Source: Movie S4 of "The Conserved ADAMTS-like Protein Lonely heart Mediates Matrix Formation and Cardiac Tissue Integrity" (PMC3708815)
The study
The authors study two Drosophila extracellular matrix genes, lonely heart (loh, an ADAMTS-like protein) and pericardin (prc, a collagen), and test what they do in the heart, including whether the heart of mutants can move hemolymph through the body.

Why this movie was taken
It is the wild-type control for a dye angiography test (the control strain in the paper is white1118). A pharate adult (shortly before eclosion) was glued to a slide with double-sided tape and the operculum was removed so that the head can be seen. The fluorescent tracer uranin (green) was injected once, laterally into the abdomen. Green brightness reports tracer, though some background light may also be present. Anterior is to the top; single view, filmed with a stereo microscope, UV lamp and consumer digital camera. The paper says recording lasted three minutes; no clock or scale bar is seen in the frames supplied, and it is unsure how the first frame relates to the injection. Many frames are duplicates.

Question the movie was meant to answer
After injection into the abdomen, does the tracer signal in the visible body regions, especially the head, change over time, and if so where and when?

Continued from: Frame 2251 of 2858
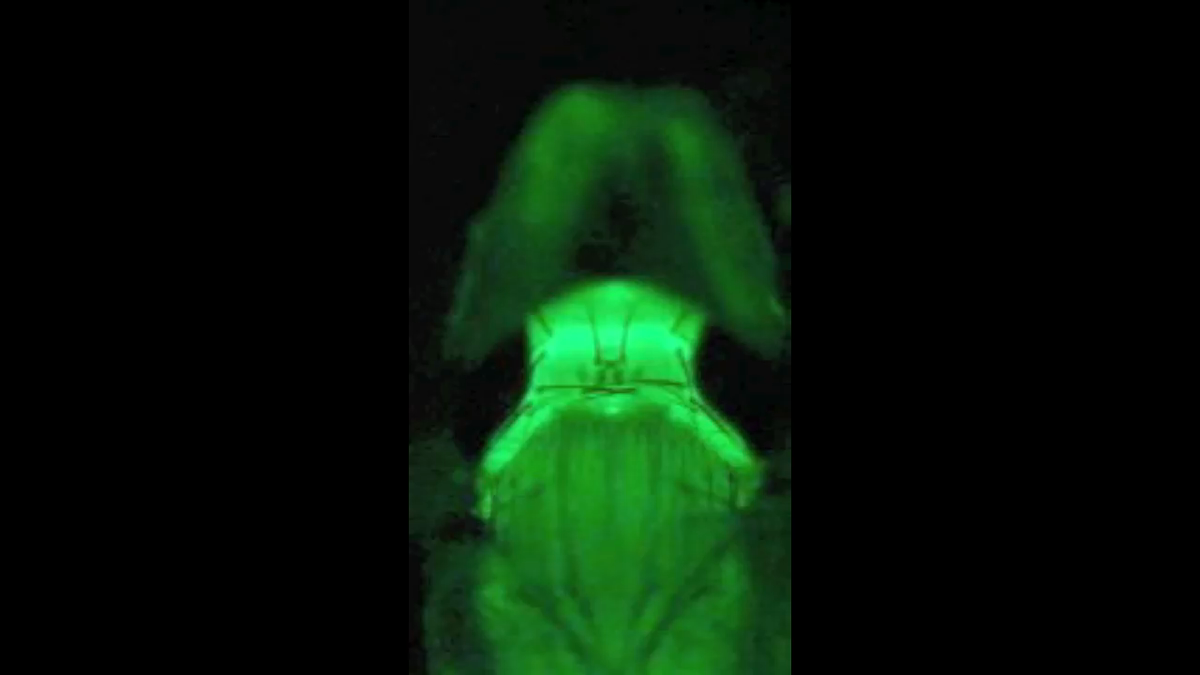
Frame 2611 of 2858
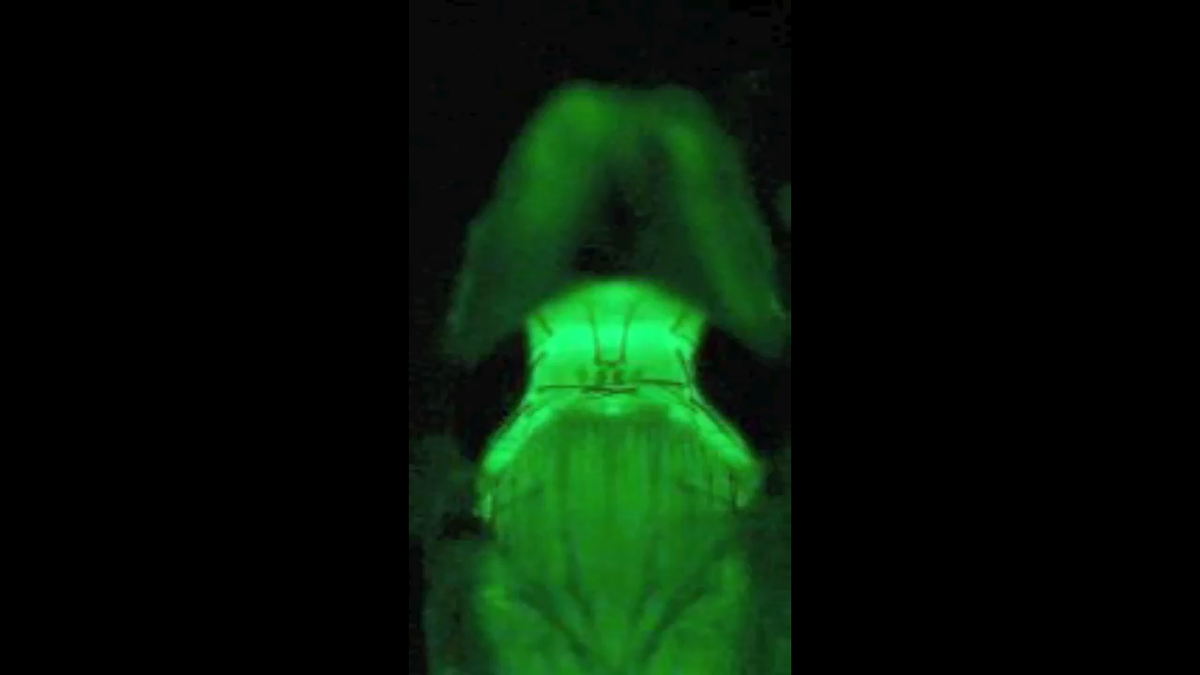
The head is now slowly losing tracer signal, while the thorax holds most of what it gained. If three minutes span the movie, over about 23 seconds the rims behind both eyes dim by about 5%, the neck spot by about 6% and becomes narrower, and the dorsal head by about 3%; the front loses about 2%. The arch changes by about 1% at most, so a change in exposure does not explain this.

The loss is gradual and greatest at the neck and rims, the places that filled first or most directly from behind. Hemolymph with less dye may now be reaching the head as dye spreads through the rest of the body, so that the early excess is diluted. Dye fading under the lamp, or uptake by tissue, could also contribute, although the thorax does not fade as much.

The thorax dims, rises a little partway through, then dims again, ending about 2% lower. That slow rise resembles a weaker version of the previous run, but no separate flash stands out, so it supports continued pumping only weakly. The narrower neck spot fits a time of little concentrated inflow.

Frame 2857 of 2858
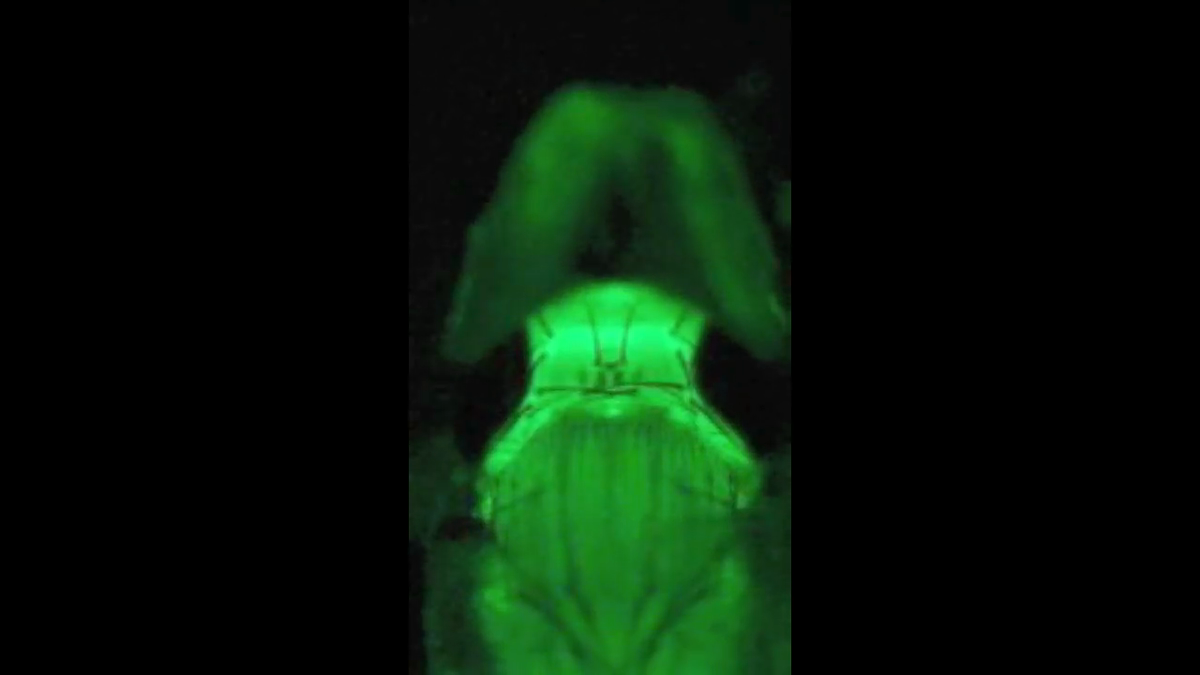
Tracer is evening out between head and thorax as the movie ends. The rims behind the eyes lose a further 4 to 5%, while the thorax first rises by about 4% and keeps about half of that, and its rear sides gain about 5%. The dorsal head dims by about 1% and the front stays level. The arch is steady, so dye is probably leaving the rims and spreading through the body, although fading and tissue uptake may add to the loss in the head.

If three minutes span the movie, tracer entered the head at the neck about 16 to 17 seconds in, filled most dorsal spaces and the rims by about 30 seconds, and reached most of the front by about a minute, with slower gain after that. It arrived in separate pulses, each seen as a midline glow in the thorax and, early on, a step of filling in the head; bouts of pulses were separated by pauses of about 10 to 23 seconds.

This fits a heart pumping forward intermittently through the aorta, as expected where an intact Pericardin matrix holds the tube. Repeated pulses long after injection argue against injection pressure as the sole drive. The heart is out of view, so abdominal contractions remain possible; similarly injected loh and prc mutants would test its contribution.

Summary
In this pharate adult, hemolymph bathes the organs directly. In flies generally, the dorsal heart pumps it through the aorta to the head, and it percolates back through the body. Assuming three minutes span the movie, tracer signal stepped up in the trunk at about 3 seconds and rose steadily there from about 5 to 16 seconds. At about 16.7 seconds (frame 265) a bolus crossed the thorax from back to front and burst into the head at the neck. More pulses followed at first about 1 to 2 seconds apart, each seen as a midline glow in the thorax and a step of filling in the head. The dorsal head and the rims behind both eyes were mostly full by about 30 seconds; the front filled more slowly, mostly by about a minute. Pulses then came in bouts separated by pauses of about 10 to 23 seconds. Early in the pauses the back of the head dimmed slightly, and it recovered when pulses returned. Now and then the rims suddenly dimmed, in some cases as the front brightened, probably because hemolymph shifted within the head. The thorax gained most between about 126 and 138 seconds, while the rims and neck slowly lost signal toward the end.

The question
Yes: tracer signal changes over time, most strongly in the head. The head is dark in frame 1 and still nearly dark at frame 259; dye arrives by frame 265 and its persistence is clear by frame 307. The rims fill between about frames 307 and 500 and the front mainly between frames 409 and 990. The thorax gains in bouts, most between frames 2005 and 2190. From frame 1525 to the end, the rims lose about 13% while the front of the thorax gains about 16%. The arch ahead of the head stays within a few percent after frame 85, so exposure does not explain these changes. Exact times are only partly answered, because there is no clock and the injection time is uncertain. Repeated pulses through the thoracic midline make heart-driven transport likely, and injection pressure alone unlikely. The heart is out of view, so abdominal contractions are not excluded.

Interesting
1. Delivery was pulsatile, with bouts and pauses. In Drosophila, separate signals regulate forward and backward heart rhythms [PMC2944847], so the pauses could be backward beating, or rest. Confidence in the pulses is high early and lower for the faint late ones; in reversal, low. Film heartbeat direction and thoracic glow together, and repeat with the heart arrested.

2. The head filled in compartments: one side led the other, and the front lagged and kept gaining during a pause. Dye also jumped from the rims to the front without a thoracic pulse. Brain, air sacs, feeding muscles or the folded ptilinum may restrict and move the fluid. Confidence is high for the delay and the jumps, low for the cause. Map the spaces by micro-CT and film head muscles and dye together.

3. The thorax gained dye late while the rims lost it. This could be return flow around flight muscle and dilution in the head, seepage from the abdomen, uptake into tissue, or partly fading of the dye. Confidence is high for both changes and low for the route. Ligate the neck after the head fills, and section the thorax after injecting a fixable tracer.

